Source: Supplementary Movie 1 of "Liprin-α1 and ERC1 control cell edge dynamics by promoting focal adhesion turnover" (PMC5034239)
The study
The authors ask how the scaffold proteins liprin-α1 and ERC1 act at the edge of migrating tumor cells. They use protein silencing and liprin-α1 mutants, and measure cell motility, invasion and focal adhesion dynamics.

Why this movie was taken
It is the GFP-only control in a set of four movies; the other three show cells expressing GFP-tagged full-length liprin-α1 or one of two truncated mutants. A human MDA-231 breast cancer cell on fibronectin was cotransfected with GFP alone (green, not fused to liprin) and mCherry-Zyxin (red, a focal adhesion marker). Single panel, live laser scanning confocal microscopy, 63x oil objective, starting 48 h after transfection. The stated acquisition is 60 min at one frame per min, but this file has only 15 frames and no printed clock, so the interval between the frames shown is uncertain. Scale bar 10 µm.

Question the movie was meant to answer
How do zyxin-labelled focal adhesions behave over time in a control cell expressing GFP alone?

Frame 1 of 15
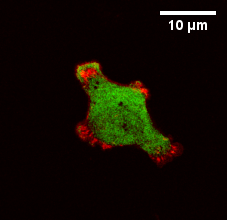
This breast cancer cell grips fibronectin through integrins, whose cytoplasmic tails recruit talin, vinculin and other adaptors that couple them to actin. Zyxin generally joins as adhesions mature under actomyosin tension and helps reinforce actin there, so mCherry-Zyxin favours force-bearing adhesions over the earliest contacts. To migrate, a cell must build adhesions beneath advancing lamellipodia and dismantle them elsewhere. Liprin-α1 and ERC1 are thought to support this turnover near the edge. Free GFP binds no adhesion partner, so this control should show baseline adhesion behaviour with endogenous liprin-α1.

The cell is now anchored at several corners with no single clear front. Zyxin concentrates in four peripheral groups, with short streaks pointing outward at the far tip of the longer arm, while the margins between them curve inward, as expected for a contractile cortex pulled between anchor points. GFP fills the cell body, sparing small round spaces that are probably vesicles or vacuoles. Most zyxin-rich margins contain little GFP, probably because they are thin and hold little cytoplasm. The blunt arm opposite the long one differs: GFP extends beyond its zyxin cluster, so its edge may have advanced past older adhesions, or may be thicker or ruffling. One frame cannot tell which corners are advancing.

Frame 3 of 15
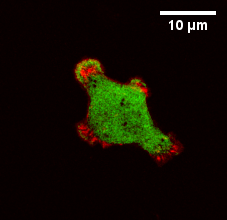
The blunt arm and the smaller corner nearest it are now pushing their edges outward, while the adhesions behind them hold almost still. The blunt tip rounds up and advances by roughly half a micrometre, and its GFP-filled rim broadens around a zyxin cluster that barely moves. This supports the earlier idea that this edge advances past older adhesions, though a thick or ruffling rim remains possible. Actin polymerization probably drives the membrane forward, with the anchored adhesions resisting actin's rearward flow. No large zyxin plaques have appeared in the new rim, as expected if young contacts have yet to mature under tension.

At the long arm, the zyxin streaks persist while the faint margin around them changes shape, so the edge there remodels without clear net advance. The remaining corner already loses a little ground: its margin draws in by a few tenths of a micrometre and its zyxin falls slightly, though the streaks stay in place. Protrusion on one side, with adhesions still holding at every corner, would explain why the cell body hardly moves.

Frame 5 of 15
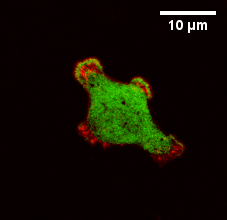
The smaller corner near the blunt arm is now the most active front: its edge advances by roughly half a micrometre, and a continuous GFP-filled rim wraps around the zyxin band, which stretches along the margin. Part of that band lay almost at the edge before, so membrane has moved out past existing adhesions here.

The blunt arm advances less, and its compact zyxin cluster loosens into weaker patches with gaps between them. The arm's total zyxin hardly changes, so zyxin is spreading out from the old cluster more than leaving the arm. Adhesions left behind an advancing edge are probably disassembling or losing tension. A small adhesion on the nearby concave margin keeps its brightness, so bleaching or a focus change is a poor explanation.

At the long arm, GFP now lines one side of the tip, and the outer corner on that side advances by up to half a micrometre while zyxin strengthens behind it. A thickened or ruffling rim is therefore accompanying real protrusion. The remaining corner keeps its zyxin streaks, though they weaken a little as its outer margin draws in. The corners thus behave independently, and the cell body stays in place.

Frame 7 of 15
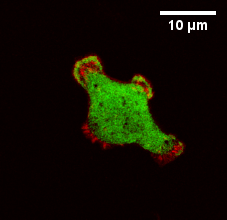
The cell is becoming more asymmetric: the two corners on one side keep protruding while the corner opposite the smaller one retracts. At that retracting corner, the outer margin draws in by more than half a micrometre over two steps, and its zyxin drops by about two fifths. The outermost patch shrinks most, while weakened streaks project as separate spikes from places they held before. Actomyosin contraction is probably pulling membrane back between adhesions that still grip fibronectin. Zyxin leaves adhesions early when contraction is blocked (PMC3767655), so this loss could mean falling tension at the streaks as well as disassembly. A thin GFP arc that lined this edge has gone, as if its protruding rim collapsed.

The blunt arm and smaller corner each gain a little under half a micrometre. Behind the blunt arm's edge, zyxin thins further, and the smaller corner's band breaks into unequal pieces, brighter toward one end. Continued loss on the old ground behind both rims favours adhesion disassembly over a passing focus change, though it does not prove it.

The long arm keeps its outline while zyxin at its outer corner spreads into a broader cluster, now rimmed by GFP. Adhesions there are probably being reinforced behind the recently advanced edge.

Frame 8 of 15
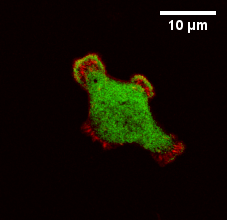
The blunt arm is now the clearest front, pushing its tip and the flank facing the smaller corner outward by roughly 0.2 to 0.4 µm, so it widens as well as lengthens. GFP-rich cytoplasm fills more of its neck, and a round GFP-free space, probably a vacuole, sits almost a micrometre closer to the tip if it is the same one. Cell contents may therefore be following the protrusion.

Zyxin keeps fading on the ground where the blunt cluster and the smaller corner's band first stood, while more zyxin collects farther out under ground the two corners have gained. Their total zyxin hardly changes. The adhesion zone is thus moving outward by loss at its inner side and gain at its outer side, which suggests turnover, although slow sliding is not excluded.

The opposite corner is still losing ground: its lower flank draws in by a few tenths of a micrometre, and its zyxin weakens again by about a fifth, leaving faint spikes along the margin. At the long arm, GFP leaves most of one side of the tip and appears as a thin line along another edge, while the zyxin cluster and outline persist. The thickened rim there has therefore shifted along the tip rather than stayed in one place.

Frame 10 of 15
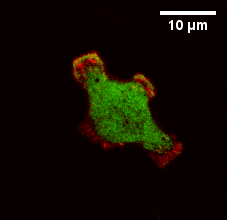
Bright zyxin patches now build up behind the two corners of the blunt arm's tip, largely on fibronectin the cell had not covered at the start. Meanwhile zyxin on the ground of the original cluster keeps fading. New adhesions have probably matured near the rim as old ones disassemble, since a cluster dragged by contraction should move inward; sliding outward is not fully excluded. The tip advances mainly at one side, by about 0.4 µm, and turns from rounded to angular, as expected if tension focuses at these corners. The vacuole in its neck barely moves, so cytoplasm is no longer visibly following.

The corner opposite the smaller one has switched from retraction to protrusion. A faint zyxin-containing margin spreads almost half a micrometre beyond its streaks and fills the gaps between the former spikes, while the dim streaks hold their places. Remaining adhesions probably anchored this corner while actin assembly pushed a thin sheet out again, so the withdrawal was not commitment to becoming a rear. Between this corner and the long arm, one small margin adhesion gains much zyxin, so loading differs between neighbouring adhesions.

The smaller corner creeps outward. The long arm's outermost side withdraws by roughly 0.3 µm while its other corner spreads by a similar amount, still edged by a faint GFP line.

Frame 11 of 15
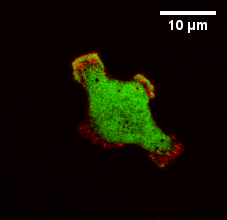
The two advancing fronts largely pause this interval, while the opposite corner and the long arm spread slightly. The blunt arm's tip flattens into a straighter front between two sharper corners, shifting by at most about 0.2 to 0.4 µm. Actin assembly there is probably now nearly balanced by membrane tension and rearward pull. The zyxin patches behind its corners keep their positions and most of their brightness, so the edge reshapes around anchored adhesions rather than carrying them along. The smaller corner's band also holds.

The patches look thinner mainly because GFP brightens by about a third across the cell body. A slightly higher focal plane could raise GFP and sharpen the vacuole-like spaces, but adhesion zyxin hardly changes, so this interval gives no clear sign of disassembly.

The opposite corner keeps its re-extended margin and pushes one flank out by a few tenths of a micrometre, so its return to protrusion was more than a flicker. At the long arm, the edges near its lower corner creep out while a thin GFP line traces both of them. The line persists from the previous frames, and its extra brightness may only follow the cell-wide rise in GFP.

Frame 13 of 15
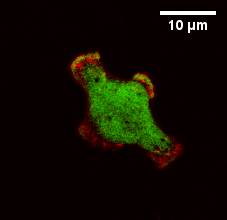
The blunt arm now pulls in the flank facing the smaller corner, undoing part of its earlier widening, while its tip stays anchored. The zyxin-marked outline withdraws by about 0.2 to 0.35 µm, and GFP retreats farther in places, so a thin sheet probably remains outside it. The flank turns from bulging to concave, leaving the nearest tip corner jutting out as a small hook. Zyxin patches behind both tip corners hold their places, and adhesions at the base of the flank brighten a little, so contraction is probably drawing in membrane between gripped sites. The opposite tip corner rounds and creeps outward by up to 0.4 µm, so protrusion and retraction coexist within one arm.

The tip patches and the smaller corner's band keep similar zyxin brightness behind slowly moving rims. They stand out more because GFP in the cell body dims, so this is not evidence of reinforcement.

The opposite corner is still advancing, by up to 0.4 µm, and its zyxin, including that in the old streaks, rises by about a quarter. A thin GFP arc again lines its edge. Adhesions are probably being reloaded or rebuilt behind the renewed protrusion. The long arm keeps most of its zyxin streaks and the thin GFP line along its tip, while its upper flank draws in by roughly half a micrometre.

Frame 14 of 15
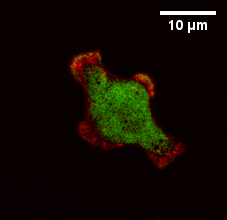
The long arm now extends a small rounded lobe from its outer corner, advancing by roughly 0.4 µm after frames of little net movement there. Zyxin streaks run into its base, so actin assembly is probably pushing a thin sheet forward from anchored adhesions. The lobe shows almost no GFP, but GFP is at its dimmest across the whole cell, so a thin or weakly ruffling rim could fall below detection.

The opposite corner regains zyxin: its signal rises by about another quarter, and the old streaks stand out again where they had faded. Since zyxin in the cell body stays steady, adhesions there are probably regaining tension or being rebuilt under the re-extended sheet.

At the blunt arm, the hook beside the retracted flank partly fills in, so withdrawal has stopped and the margin is spreading slightly again. Its zyxin patches keep their positions; one keeps its brightness and the other weakens a little. They stand out more sharply mainly because GFP recedes from the zone between cell body and rim. The smaller corner's band brightens slightly without moving much. A focus closer to the fibronectin may explain the GFP loss, but no anchorage is visibly lost.

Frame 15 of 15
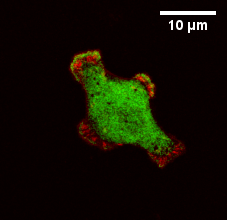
The cell ends the movie still spread between its four adhesive corners, adjusting its margins around adhesions that hold their places. At the long arm, the new lobe persists and the notch between it and the flank largely fills, as if the protruding sheet is broadening sideways from anchored zyxin streaks. The opposite corner's faint margin also spreads slightly along its flank, while the blunt arm and smaller corner barely move.

GFP now traces the rims of the blunt arm and smaller corner more strongly and forms a thin line at the opposite corner's edge. Those rims are probably thicker or ruffled compared with the flat zone behind them, where zyxin sits. GFP also brightens throughout the cell body and vacuole-like spaces sharpen, so a higher focus probably explains part of this, along with the slight zyxin dimming.

Over the movie, this control cell repeatedly protrudes and retracts locally, yet its spread area grows by nearly a fifth. Zyxin has almost left its original ground at the blunt arm and smaller corner and now stands farther out. The opposite corner fell to about a third of its starting zyxin and recovered to nearly half without giving up its place. Adhesions thus turn over while every corner stays anchored.

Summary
This breast cancer cell grips fibronectin at four zyxin-rich corners. Zyxin usually marks adhesions under actomyosin tension. Actin assembly probably pushes the margins out, while contraction curves the edges between corners inward. Timing is by frame: about 4 min per step if the file spans the stated hour, 1 min if it shows consecutive frames.

The cell spreads steadily, from about 195 to 230 µm² (frames 1–15). The blunt arm and the smaller corner advanced most in frames 1–10, and by frame 15 had gained roughly 2 and 1.5 µm; the margin between them also moved out by about 1 µm. The opposite corner retracted until frame 8, re-extended from frame 9 and ended near its starting outline. The blunt arm's flank pulled in slightly at frames 11–13. The long arm rearranged its tip throughout, extended a small lobe at frame 14 and ended with a small gain. No corner let go, so the cell as a whole hardly travelled.

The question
Partly answered. Zyxin adhesions persisted as groups at every corner (frames 1–15) while their members changed. Where zyxin stood in frame 1 at the blunt arm and smaller corner, it declined steadily to near cell-body level, losing half its excess by frames 7–8. Bright patches meanwhile built up farther out, mostly at frames 8–10 in the blunt arm, on substrate the cell had not covered in frame 1. Replacement fits better than sliding, because contraction would normally pull adhesions inward and one inner streak at the smaller corner stayed put throughout; the frame spacing cannot exclude sliding. At the opposite corner, zyxin fell by about 70% by frames 8–11 and recovered to nearly half by frame 15. A small adhesion on a concave margin kept its brightness and others gained, so these losses are local rather than bleaching or focus. Individual adhesion lifetimes cannot be given in minutes, since the interval is uncertain. One control cell also cannot show what liprin-α1 does.

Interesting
First, zyxin at the blunt arm advances in a step. Its peak lags up to about 3 µm behind the tip by frame 7, then stands 1–1.5 µm behind it once new patches form (frames 9–15). In spreading fibroblasts, the outermost adhesions set the lamellipodium–lamellum boundary, which moves forward as new ones form (PMC2535565); the same may happen here. Moderate confidence; test by imaging paxillin, zyxin and actin together in TIRF, with and without myosin inhibition.

Second, the opposite corner loses most of its zyxin while retracting, yet keeps its place and re-extends. When contraction is blocked, zyxin leaves adhesions before paxillin, and zyxin-poor adhesions remain (PMC3767655), so this corner may have lost tension without losing its grip. Moderate confidence that zyxin loss is not full release, low that tension is the cause; test with paxillin or integrin beside zyxin and traction force microscopy.

Third, GFP rims follow local protrusion. The blunt arm and smaller corner keep strong ones, while the opposite corner's thin GFP arc is present in frames 1–5, gone during retraction and early re-extension (frames 7–10), and back by frames 12–15. Such rims may be thicker or ruffling edges with more Rac activity. The pattern is clear in this cell, but overall GFP brightness fluctuates and faint signal is cut off; test with a Rac biosensor and z-stacks in many cells.

